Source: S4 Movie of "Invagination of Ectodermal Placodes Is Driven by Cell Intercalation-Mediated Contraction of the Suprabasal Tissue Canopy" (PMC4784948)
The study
Teeth, hair follicles and mammary glands start as placodes, local epithelial thickenings that then fold into the mesenchyme. The authors use live imaging, cutting and inhibitors in mouse embryonic tissue to ask which cell behaviours and forces bend the epithelium.

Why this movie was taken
It is part of the live description of cells in the untreated molar placode. A frontal slice (about 250 µm thick) of an E12.5 molar tooth primordium was kept in culture and filmed by confocal microscopy. Tamoxifen-inducible Cre in mT/mG mice gives mosaic membrane GFP (shown in grey), so only some cells are outlined. Left: overview, buccal (cheek) side to the left. Right: close-up of suprabasal cells (those above the basal layer that contacts the basal lamina). Coloured outlines and a yellow arrow are author annotations. Timestamp hh:mm, 8 min per frame; the caption says 3 h, but the last frame supplied reads 01:20. Scale not given.

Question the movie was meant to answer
What do individual suprabasal cells do over time in the placode, in shape, position and relation to neighbours?

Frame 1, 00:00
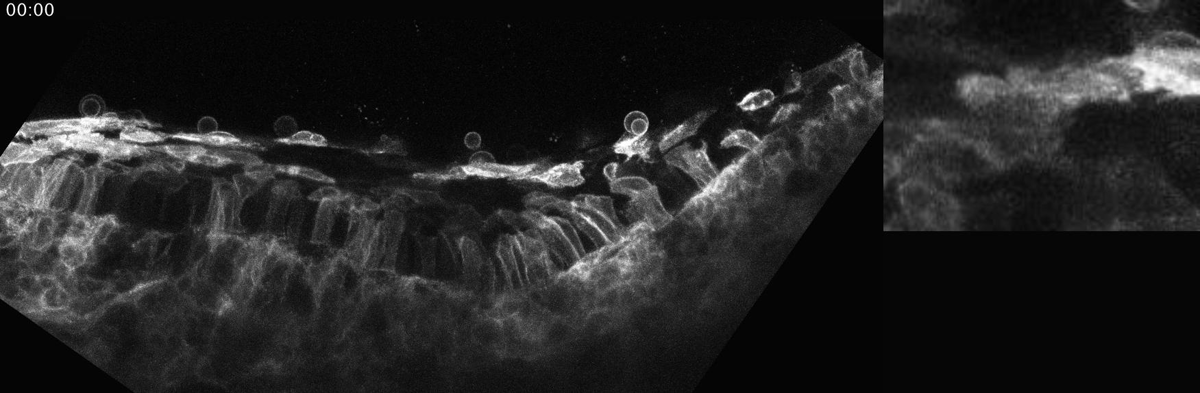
The molar placode is a stratified sheet of oral epithelium that has thickened and is starting to bend into the mesenchyme, which will later condense around the tooth bud. Its basal cells sit on the basal lamina as a palisade of tall columns. Above them, suprabasal cells lie flattened and elongated along the surface, bridging the shallow dip. On the lingual side the epithelium rises steeply, and the basal columns there lean and fan out, some with curved apical ends, so the tissue is already bent when filming starts.

Membrane GFP marks only cells that recombined, so the dark stretches within the epithelium are probably unlabelled cells rather than spaces. The round, ring-like profiles on the free surface are probably blebs or rounded, shedding cells.

Bending could come from the basal cells changing shape, from growth, or from suprabasal cells pulling across the dip. The last would require suprabasal cells to adhere to neighbours, generate actomyosin tension and perhaps change places, which is what tracking them can test. In the close-up, which is not synchronised with the overview and already shows the 00:24 stage, a bright suprabasal cell abuts or overlaps a dimmer, elongated neighbour, with a largely unlabelled region beneath. One image shows their arrangement but cannot show whether they are moving or under tension.

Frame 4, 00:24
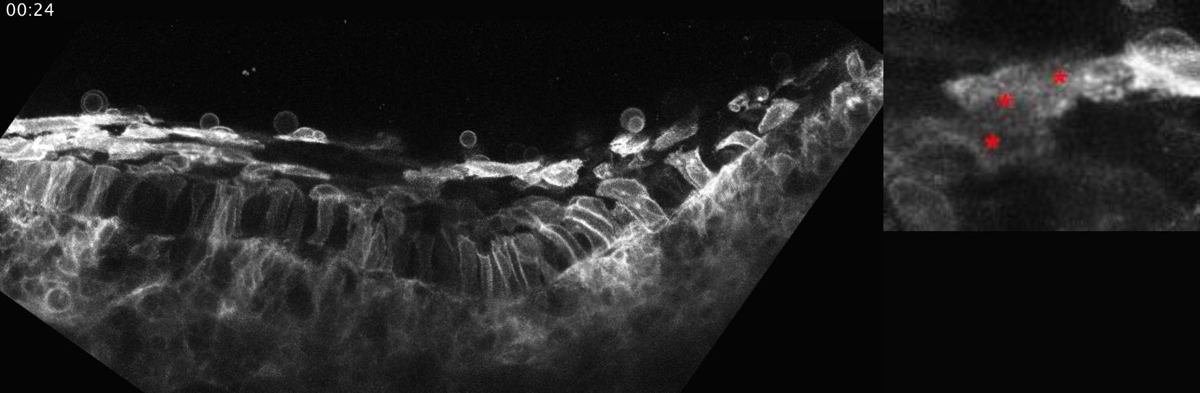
On the lingual slope, epithelial cells keep their feet on the basal lamina while their upper ends shift and reach toward the middle of the placode. Over 24 minutes one large column extends its head centrally and leans further, and a curved cell higher up the slope becomes thinner and more hooked. A fixed base with a displaced apex would fit cells being drawn inward by suprabasal neighbours, or crawling up and centrally themselves: in early salivary and molar placodes, outer cells stay attached to the lamina while sending centrally directed apical protrusions (PMC7217937). A slight change of focal plane could contribute, since faint profiles also appear nearby.

The two flanks start to approach each other, the buccal suprabasal cells sliding lingually while the lingual slope shifts slightly buccally. The centre of the basal contour sinks by only a few per cent of the epithelial thickness, so the overall bend hardly changes yet.

A superficial cell high on the lingual side breaks into small rounded pieces, probably dying or shedding.

In the close-up, three asterisks now mark suprabasal cells, two along the upper layer and one deeper, so the "elongated neighbour" I described is probably more than one cell. That panel is held on a single image, of the 00:32 stage, so the cells' apparent stillness says nothing about stability.

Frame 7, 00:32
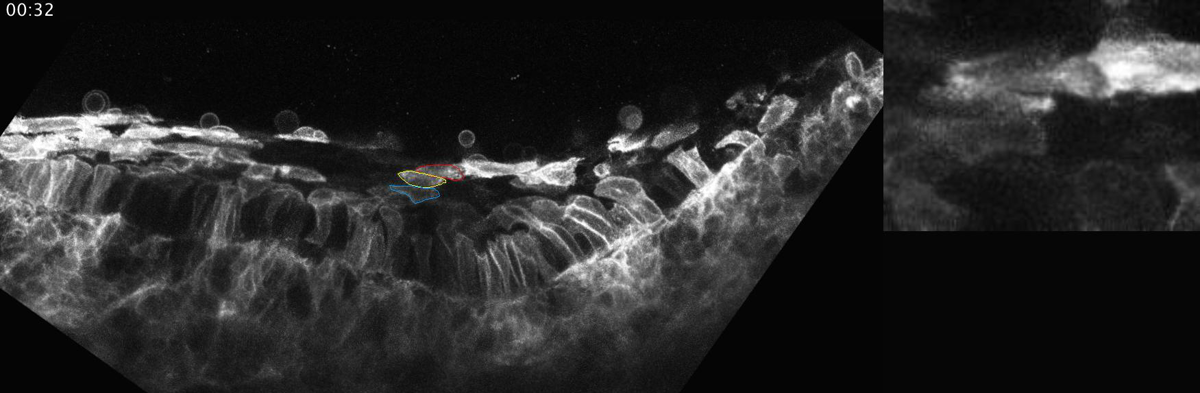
The three marked suprabasal cells form a stepped, overlapping stack, and the upper ones are now sliding over those beneath. The overview outlines at 00:32 separate an upper, lingual cell, offset from the middle cell by more than a third of a cell length, and a deeper cell that already lies largely beneath the middle one. In the close-up, which runs ahead from about 00:40 to 00:56, the upper cell and the strongly labelled neighbour pressed against its lingual end move together toward the buccal side, while the lingual tip of the middle cell moves less, so overlap increases. The neighbour's front advances by roughly an eighth of a cell length in these 16 minutes. The middle cell's tip sharpens into a small bright point beneath the upper cell.

Differential movement suggests neighbour exchange, a step toward intercalation, rather than whole-slice drift. The upper cells could be crawling over their neighbours or being pulled by them; the bright point could be a protrusion, or membrane bunched or seen edge-on. A focus shift may also have sharpened the borders.

The overview, held at 00:32, shows little further bending since 00:24.

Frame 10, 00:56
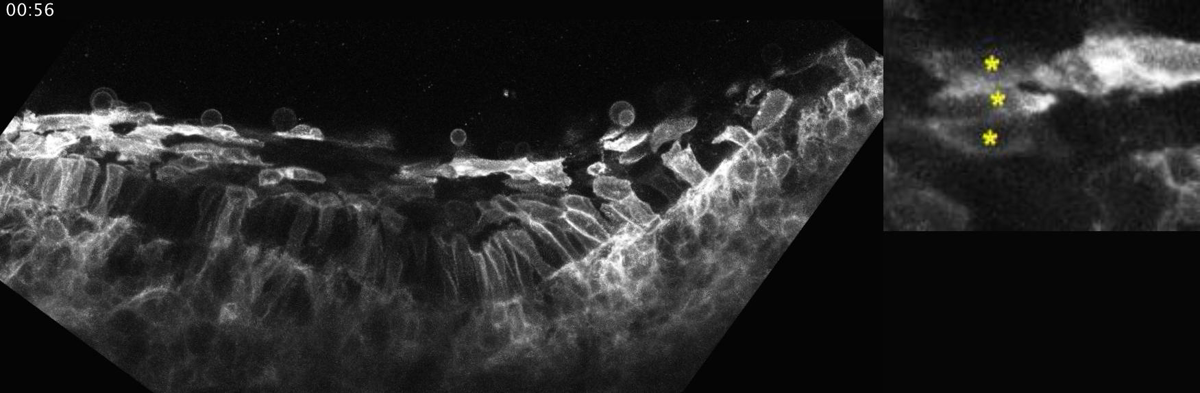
The three tracked suprabasal cells now stand almost directly above one another in the close-up, whereas the upper two had lain side by side along the layer: they have converged and stacked, as expected for intercalation. The close-up runs ahead of the overview here, covering about 01:04 to 01:20, so the stacking takes about 48 minutes from the 00:32 arrangement. The brightly labelled lingual neighbour moves buccally, mostly by about 01:04, while the middle cell's tip stays nearly fixed, so the upper cells telescope over it. In the overview, labelled suprabasal cells and columns on the buccal side move slowly the other way, lingually. The two flanks are therefore converging on the centre, which whole-slice drift cannot produce.

A dark slit widens between the upper cell and the middle cell's bright tip. It could be an unlabelled cell wedging in, a small gap or a local loss of contact; the mosaic label cannot distinguish these.

Deeper and lingual, a column extends its upper end centrally as a pointed corner, repeating the behaviour seen on the slope. The centre of the basal contour has sunk slightly since 00:00, by about a twentieth of the epithelial thickness, while the flanks have not. Stacking with maintained adhesion would draw the flanks inward like this, but the traction is inferred, and a slow focal shift could add to the change.

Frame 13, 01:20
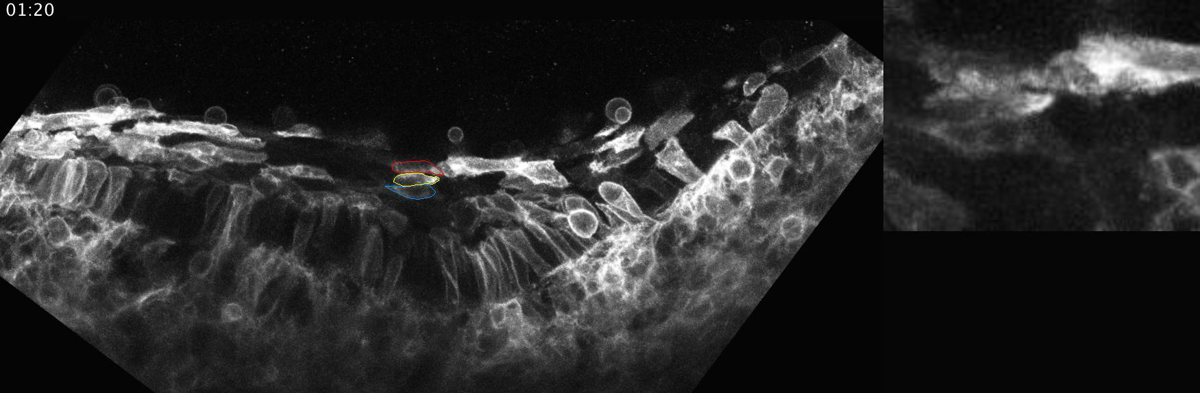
The three tracked suprabasal cells have finished stacking: the outlines at 01:20 lie one above another, where at 00:32 the upper cell was stepped lingually. Most of the change is the upper cell sliding buccally by nearly half a cell length over the middle one; the middle and deep cells already overlapped. The trio narrows along the layer by about a fifth, yet its outlined depth hardly changes, because the upper and deep cells are also drawn thinner. This is intercalation that shortens the layer without visibly thickening it in this plane. The slit beside the middle cell's tip is less distinct in the latest close-up, at about 01:28, so a lasting gap seems unlikely.

On the lingual slope, a column swells into a sphere with a sharp membrane outline, oval at 01:04 and round by 01:12. Its neighbour becomes club-shaped, with a rounded head and narrow foot reaching toward the lamina. A mesenchymal cell just beneath the lamina also rounds. Cortical tension and swelling before mitosis are the likeliest cause, though no division is visible yet. Higher up, leaning cells keep their feet at the lamina.

Since 00:00 the flanks have come closer by roughly 7% and the centre of the basal contour has sunk by about a twentieth of the epithelial thickness. This fits an inward pull from the suprabasal layer, but growth or a focal shift could also contribute, and no tension is measured.

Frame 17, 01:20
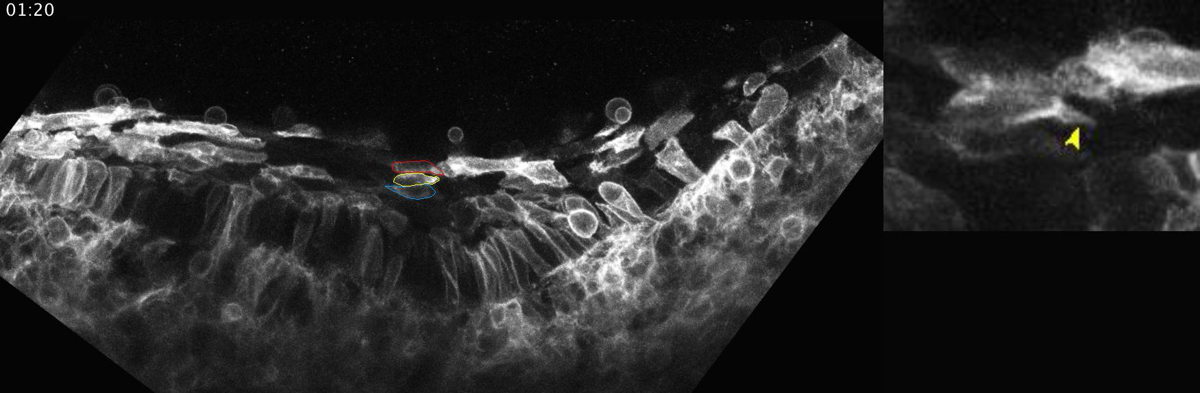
The middle suprabasal cell now sends a thin process from its lingual tip, angled lingually and deeper, into the unlabelled territory beneath its strongly labelled neighbour. Its blunt, bright end first sharpens to a point; a slender extension then appears beyond that point (arrow) and lengthens, while the bright bend at its base stays almost in place. The close-up covers about 01:36 to 01:52, so the process reaches about a quarter of the cell body's length in roughly 16 minutes. Growth from a near-stationary base favours an actin-driven protrusion over my earlier alternative of bunched membrane, and makes a retraction fibre left by a withdrawing cell less likely. Membrane entering the plane is also less likely, since a neighbouring optical section of this slice (S5 Movie) shows the same process forming.

The strongly labelled neighbour, which had been sliding buccally, pauses or drifts slightly lingually meanwhile, while the middle cell's buccal end also moves lingually. The process therefore grows while the neighbour's sliding stalls, and the middle cell may itself be creeping lingually. In other intercalating tissues, such protrusions grip neighbours and pull; gripping here is a guess, since neither adhesion nor tension is labelled.

The overview is held at 01:20, so accompanying bending cannot be judged.

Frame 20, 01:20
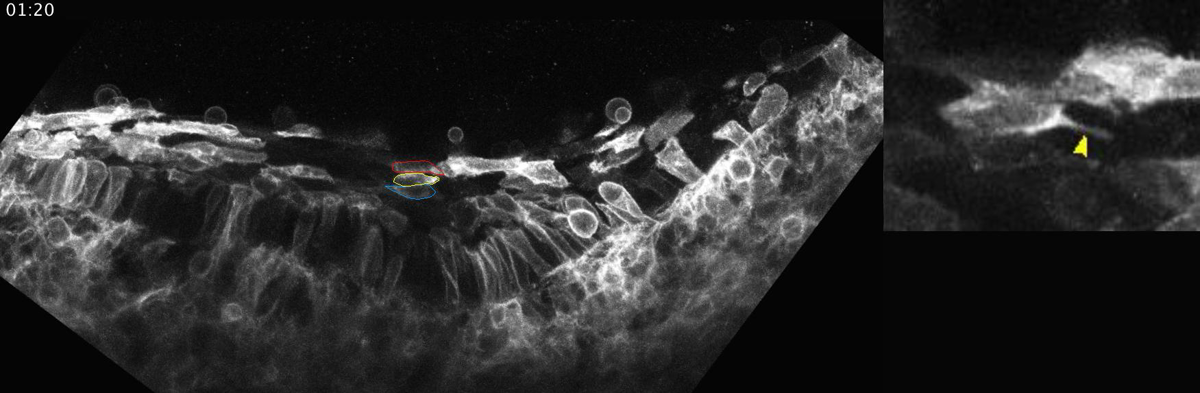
The middle suprabasal cell keeps its lingual process extended through about 02:00 to 02:16, so it has now lasted about 30 minutes and is a sustained protrusion rather than a brief flicker of membrane. The process gains roughly a third in length early in the interval, then holds that reach, about a third of the cell body's length; it first looks broad and diffuse, then thin and sharply outlined. Its bright base stays anchored relative to the cell body, while the buccal edge of the strongly labelled neighbour above advances only slightly. The broad-to-thin change could be a flat, sheet-like process folding, or a change in focal plane. The process itself is probably driven by actin polymerisation.

A dark wedge is now clear between process and neighbour, so my argument from the fading slit is weakened: an unlabelled cell may lie there, with the process sliding beneath it, but a real gap remains possible. The neighbour is not visibly drawn toward the tip, so traction by this process remains unproven. The overview is still held at 01:20.

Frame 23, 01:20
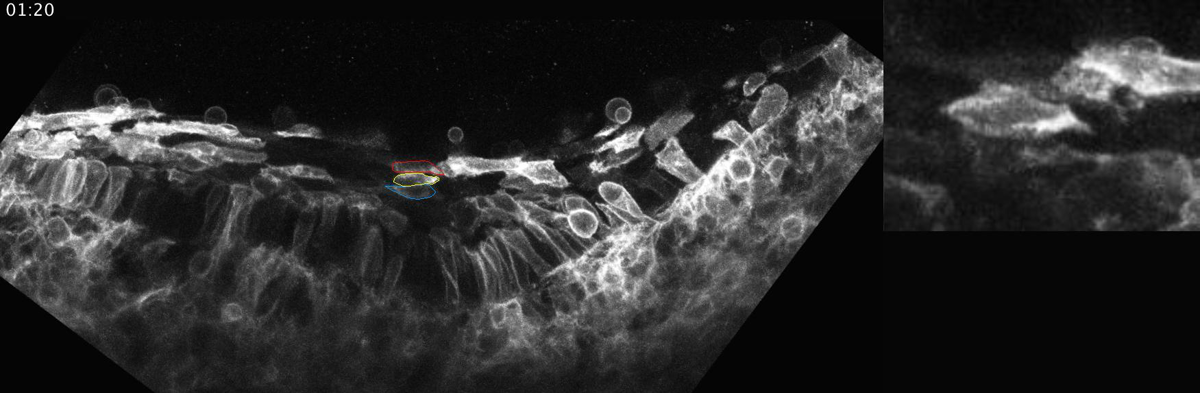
The middle suprabasal cell loses its slender lingual process at about 02:24, leaving a short, bright point on a near-stationary base. After holding for at least half an hour, the protrusion has withdrawn, as expected of an exploratory extension rather than a permanent one. A neighbouring optical section of this slice (S5 Movie) shows the same shortening, so retraction is more likely than loss of focus alone. The stub then thickens into a stout wedge and edges lingually, while the strongly labelled neighbour above barely moves. Retraction may feed membrane and cortex into a broader leading tip; actin remodelling is inferred.

The deepest tracked cell fades from view just as the process vanishes, replaced by the faint upper border of another deep cell, so the focal plane probably changed there and the three-cell stack can no longer be followed. Whether stacking lasts is therefore unknown.

The neighbour's underside develops a small, round, unlabelled pocket, first a notch, then nearly ringed by membrane. An unlabelled cell's protrusion pressing in, a membrane fold or a vacuole could each produce this. The overview is still held, so tissue bending cannot be judged.

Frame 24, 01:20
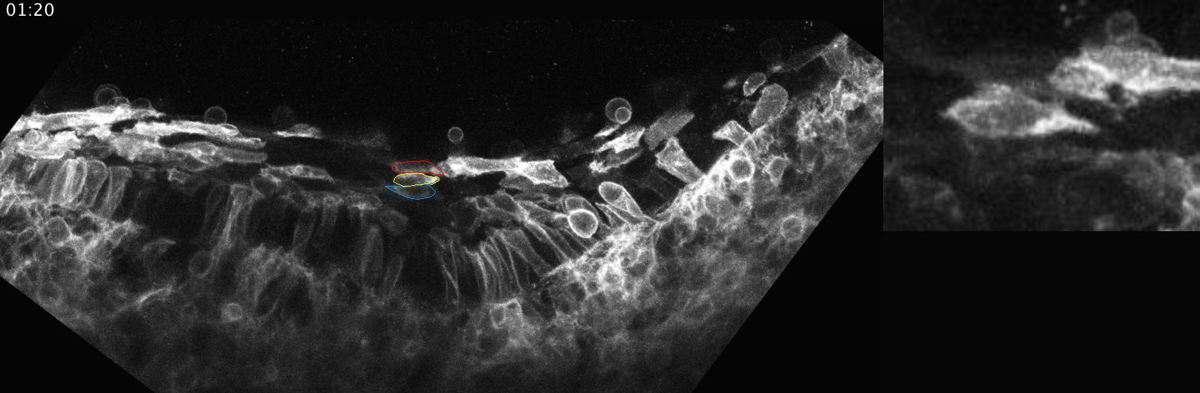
The middle suprabasal cell extends its lingual tip again: by about 02:48 the stout wedge draws out into a brighter, tapered point that reaches slightly further lingually, while its base barely shifts. Having lost one process and begun another from nearly the same site, the cell probably keeps a polarised leading edge that cycles between extension and withdrawal, with actin remodelling underneath (not labelled here). The gain is small, and the border of the deeper cell fades meanwhile, so a focus change may exaggerate it; a neighbouring optical section (S5 Movie) shows the same tapering, which favours real regrowth.

The strongly labelled neighbour now creeps a little buccally above it, so sliding resumes. Its unlabelled pocket travels with it, which favours a fold, vacuole or something attached to this cell over a stationary cell pressing in from below. On its free surface the thin-walled dome persists and a small sphere appears beside it, probably blebs or pieces of a shedding cell.

The tip and neighbour still show no visible contact, so pulling is unproven; the overview remains held.

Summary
The molar placode is a stratified epithelium: basal columns stand on the basal lamina, and flattened suprabasal cells bridge the shallow dip above them. It was already bent at 00:00. By 00:24, columns on the lingual slope leaned and reached their upper ends centrally while their feet stayed at the lamina. Between 00:32 and 01:20, the upper of three tracked suprabasal cells slid nearly half a cell length over the middle one, turning a stepped arrangement into a vertical stack and narrowing the trio by about a fifth. Over 00:00 to 01:20 the whole epithelium converged: buccal cells moved lingually and lingual cells buccally, by roughly 7% of their separation, and the centre of the basal contour sank by about a twentieth of the epithelial thickness. By 01:12 a lingual column had rounded; a companion movie of the same slice (S5) shows it dividing at about 02:00, so this was mitosis. The close-up runs ahead of the overview, to about 02:48. It shows the middle cell extending a thin lingual process at about 01:44, holding it for at least half an hour, losing it by about 02:24, then drawing out a stouter point from nearly the same site. The bright neighbour's buccal sliding mostly stalled after about 01:28. If these cells adhere and pull, their convergence could draw the flanks inward, as proposed for tooth, hair and mammary buds (PMC7217937). Neither adhesion nor tension is labelled.

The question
Suprabasal cells change shape, slide over one another and rearrange into a vertical stack, consistent with intercalation, and at least one extends and withdraws protrusions between its neighbours. The movie answers this partly. The outlines at 00:32 and 01:20 show the change in position most clearly; the later close-ups, first with the arrow and then with the tapered tip, show the change in shape. Tissue narrowing and slight deepening accompany the stacking, but the movie does not show that stacking causes them. The evidence covers three tracked cells in one optical plane, much of it through author outlines; unlabelled cells are invisible, and a focal shift could contribute. Whether the stack lasts is unknown, because the deepest cell leaves view after about 02:16.

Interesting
1. The middle cell twice forms a process at nearly the same lingual site. This could mean a persistent leading edge that probes and retracts. Fairly sure, since a neighbouring section shows both the loss and the regrowth. Image mosaic LifeAct in 3D at shorter intervals, and inhibit Arp2/3 or Rac.

2. Lingual columns lean centrally with fixed feet while both flanks converge. Leaning could reflect inward traction or active apical crawling, which has been described in early salivary and molar placodes (PMC7217937). Fairly sure of the movements, unsure of the cause. Cut the suprabasal layer by laser and watch whether the columns recoil; inhibit myosin II and Arp2/3 separately. The neighbouring columns that round and divide raise a further question: do their daughters join the suprabasal layer? Follow them with a histone reporter.

3. The bright neighbour carries a small unlabelled pocket on its underside. It could be a vacuole, a membrane fold or an engulfed piece of an unlabelled cell. Low confidence. Use the tdTomato channel to reveal unrecombined membrane, with z-stacks and electron microscopy.

